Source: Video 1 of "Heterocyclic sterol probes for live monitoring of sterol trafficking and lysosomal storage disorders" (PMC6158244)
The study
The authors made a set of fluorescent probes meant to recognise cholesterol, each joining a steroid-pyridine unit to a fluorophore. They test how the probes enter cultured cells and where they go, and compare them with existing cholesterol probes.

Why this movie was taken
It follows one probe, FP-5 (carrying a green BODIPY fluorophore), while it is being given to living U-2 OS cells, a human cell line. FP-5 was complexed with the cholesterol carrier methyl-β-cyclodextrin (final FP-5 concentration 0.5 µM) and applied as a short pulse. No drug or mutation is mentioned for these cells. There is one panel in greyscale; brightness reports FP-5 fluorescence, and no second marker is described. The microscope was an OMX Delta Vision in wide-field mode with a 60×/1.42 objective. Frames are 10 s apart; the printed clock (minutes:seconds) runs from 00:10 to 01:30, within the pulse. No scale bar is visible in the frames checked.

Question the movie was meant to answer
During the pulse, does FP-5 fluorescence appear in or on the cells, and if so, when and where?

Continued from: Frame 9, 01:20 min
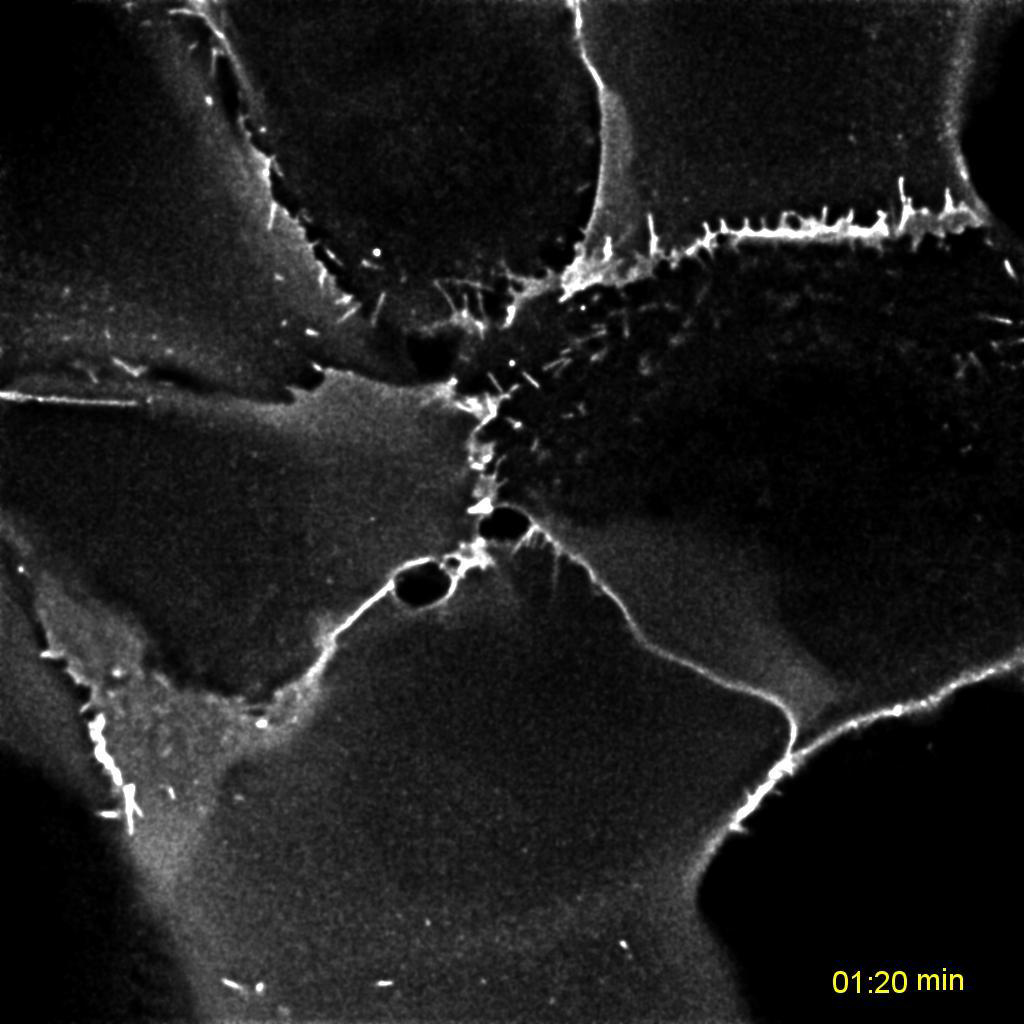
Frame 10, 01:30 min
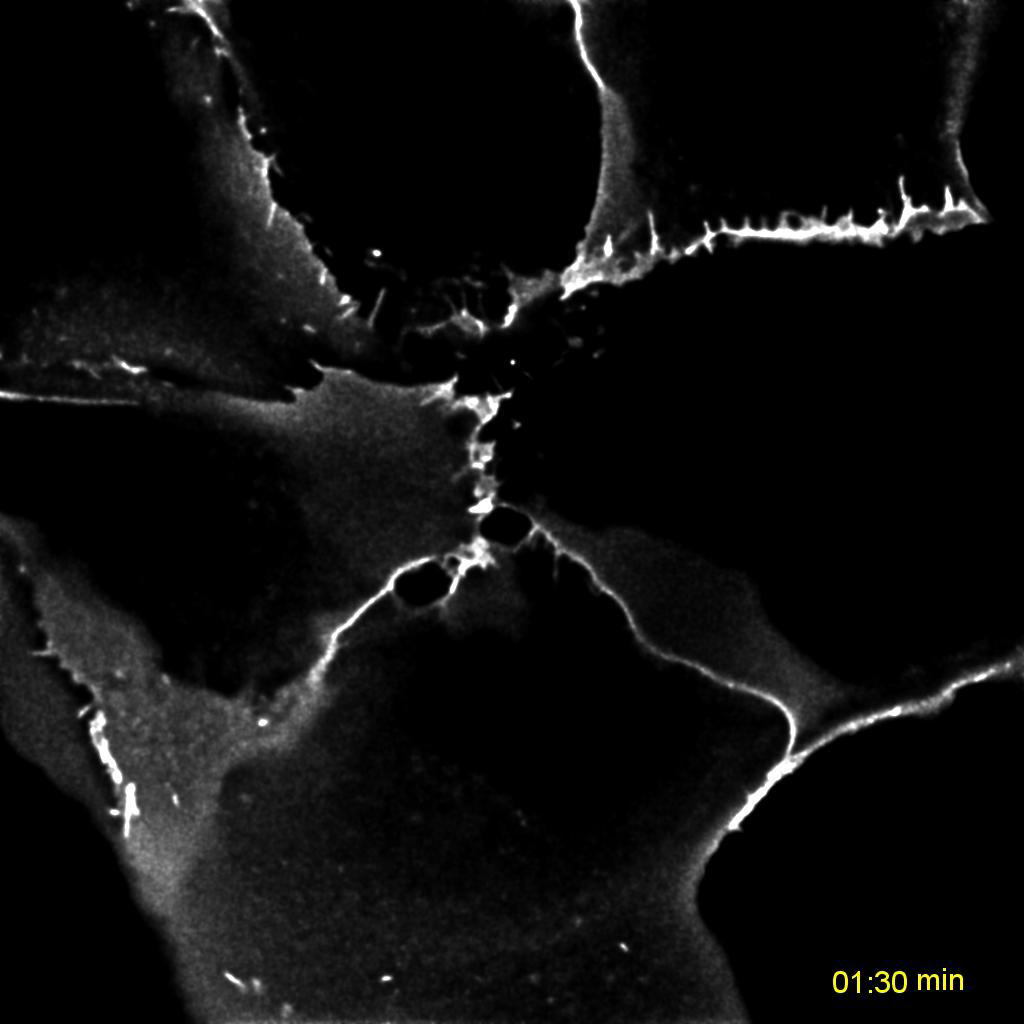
FP-5 still marks the outer membrane at 90 s. The thick cell bodies lose nearly all their haze, while borders lose only about a tenth to a sixth and thin margins keep a weaker signal. Dim and bright membrane lose roughly the same amount of light, as removal of blurred background would do, whereas probe returning to cyclodextrin should take most from the most heavily labelled membrane. Most rods on the right-hand cell vanish together, and they lose far more than the membrane around them, as upper-surface protrusions would if focus moved toward the dish. This abrupt change is therefore probably a focal and background shift, not sterol leaving.

The surviving signal maps thin lamellae, where upper and lower membranes lie close enough to blur together. At the lower cell's left, the bright patch below the scalloped margin gains a sharp smooth outline against the lower cell, suggesting a thin lamella, perhaps the left-hand cell's, overlapping it. The wedge beside the lower cell's right-hand contact also resembles these margins, so one thin lamella could explain it, and my earlier overlap reading there is less secure.

The right-hand cell's free edge pushes out a small bulge, probably a ruffle, and spikes below the junction become less distinct. The elongated dot moves on by another 0.7 µm, about 4 µm since 30 s. No perinuclear cluster, nuclear envelope or ER pattern appears, so the movie shows rapid surface labelling but leaves internal delivery unproven.

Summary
FP-5 quickly labels the outer membrane of these U-2 OS cells. Cyclodextrin probably hands the probe directly to membrane across the exposed surface, as it does sterols in other work. At 00:00 no cell is visible. At 10 s borders are faintly traced, by 20 s they are sharply outlined, and from 30 to 40 s thin contacts emerge. Flat margins brighten in step with folds and look dimmer probably because they stack less membrane along the light path. Gains shrink with time: by 50–70 s thick cell bodies rise only 1–5% per 10 s, while thin margins still gain about a tenth. Loading has therefore slowed without clearly ending, although focus drift prevents a reliable curve.

The labelled surface keeps moving. Margins form and lose notches, left-edge spikes regroup between 60 and 90 s, and a strand across the gap at the junction is faint at 30 s, clear at 40 s and gone by 80 s. Actin probably drives this. Upper-surface rods dim from 50 s and mostly vanish at 90 s, and cell-body haze drops at 80 s and nearly disappears at 90 s. Borders lose little, so focus and background change explain this better than sterol loss.

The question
The movie answers this partly. FP-5 clearly appears on the cells: borders and free edges are visible at 00:10, strong by 00:20, and joined by thin contacts at 00:30–00:40. Labelling persists through 01:30.

Whether FP-5 gets inside is not settled. No frame shows a nuclear envelope, ER network or perinuclear cluster. In the paper's companion movie, of what looks like the same cells, no clear network shows at 5 min but one does by 10 min, so similar imaging can reveal it and ER labelling probably comes later. Dots seen from 00:20 onward could be early vesicles, protrusion tips or aggregates, and wide-field blur mixes surface with interior. A weak internal pool could be missed. The blank 00:00 frame argues against cell autofluorescence, but the exact moment probe reached the cells is not shown, and without a membrane or organelle marker the delivery route remains untested.

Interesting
1. One dot beside the scalloped margin travels about 4 µm on a nearly steady course from 30 to 90 s, becoming rod-shaped, while a round dot nearby wanders and fades at 70 s. Short rods near the lower cell's bottom, seen from 20–30 s, persist while the right-hand cell's rods vanish. They may be endosomes or structures in a lower plane. Confidence in the motion and persistence is good, in identity low. Z-stacks with an endosome marker, and a dynamin inhibitor, would test this.

2. The comb of spikes along the upper-right border keeps much of its spacing from 30 to 90 s, while the left-edge spikes rearrange. Adhesion to the neighbour may stabilise the comb. The contrast is moderate, the cause a guess. Imaging actin and cadherin, then disrupting adhesion, would test it.

3. Beyond the lower cell's left edge, a labelled sheet already stands above bare ground at 20 s and becomes distinct by 70–90 s. It is probably a neighbour's thin lamella, so part of the edge I called free faces another cell across a narrow gap. Confidence is moderate; probe gain, spreading and improved focus cannot be separated. Differently labelled neighbours imaged in z would resolve this.

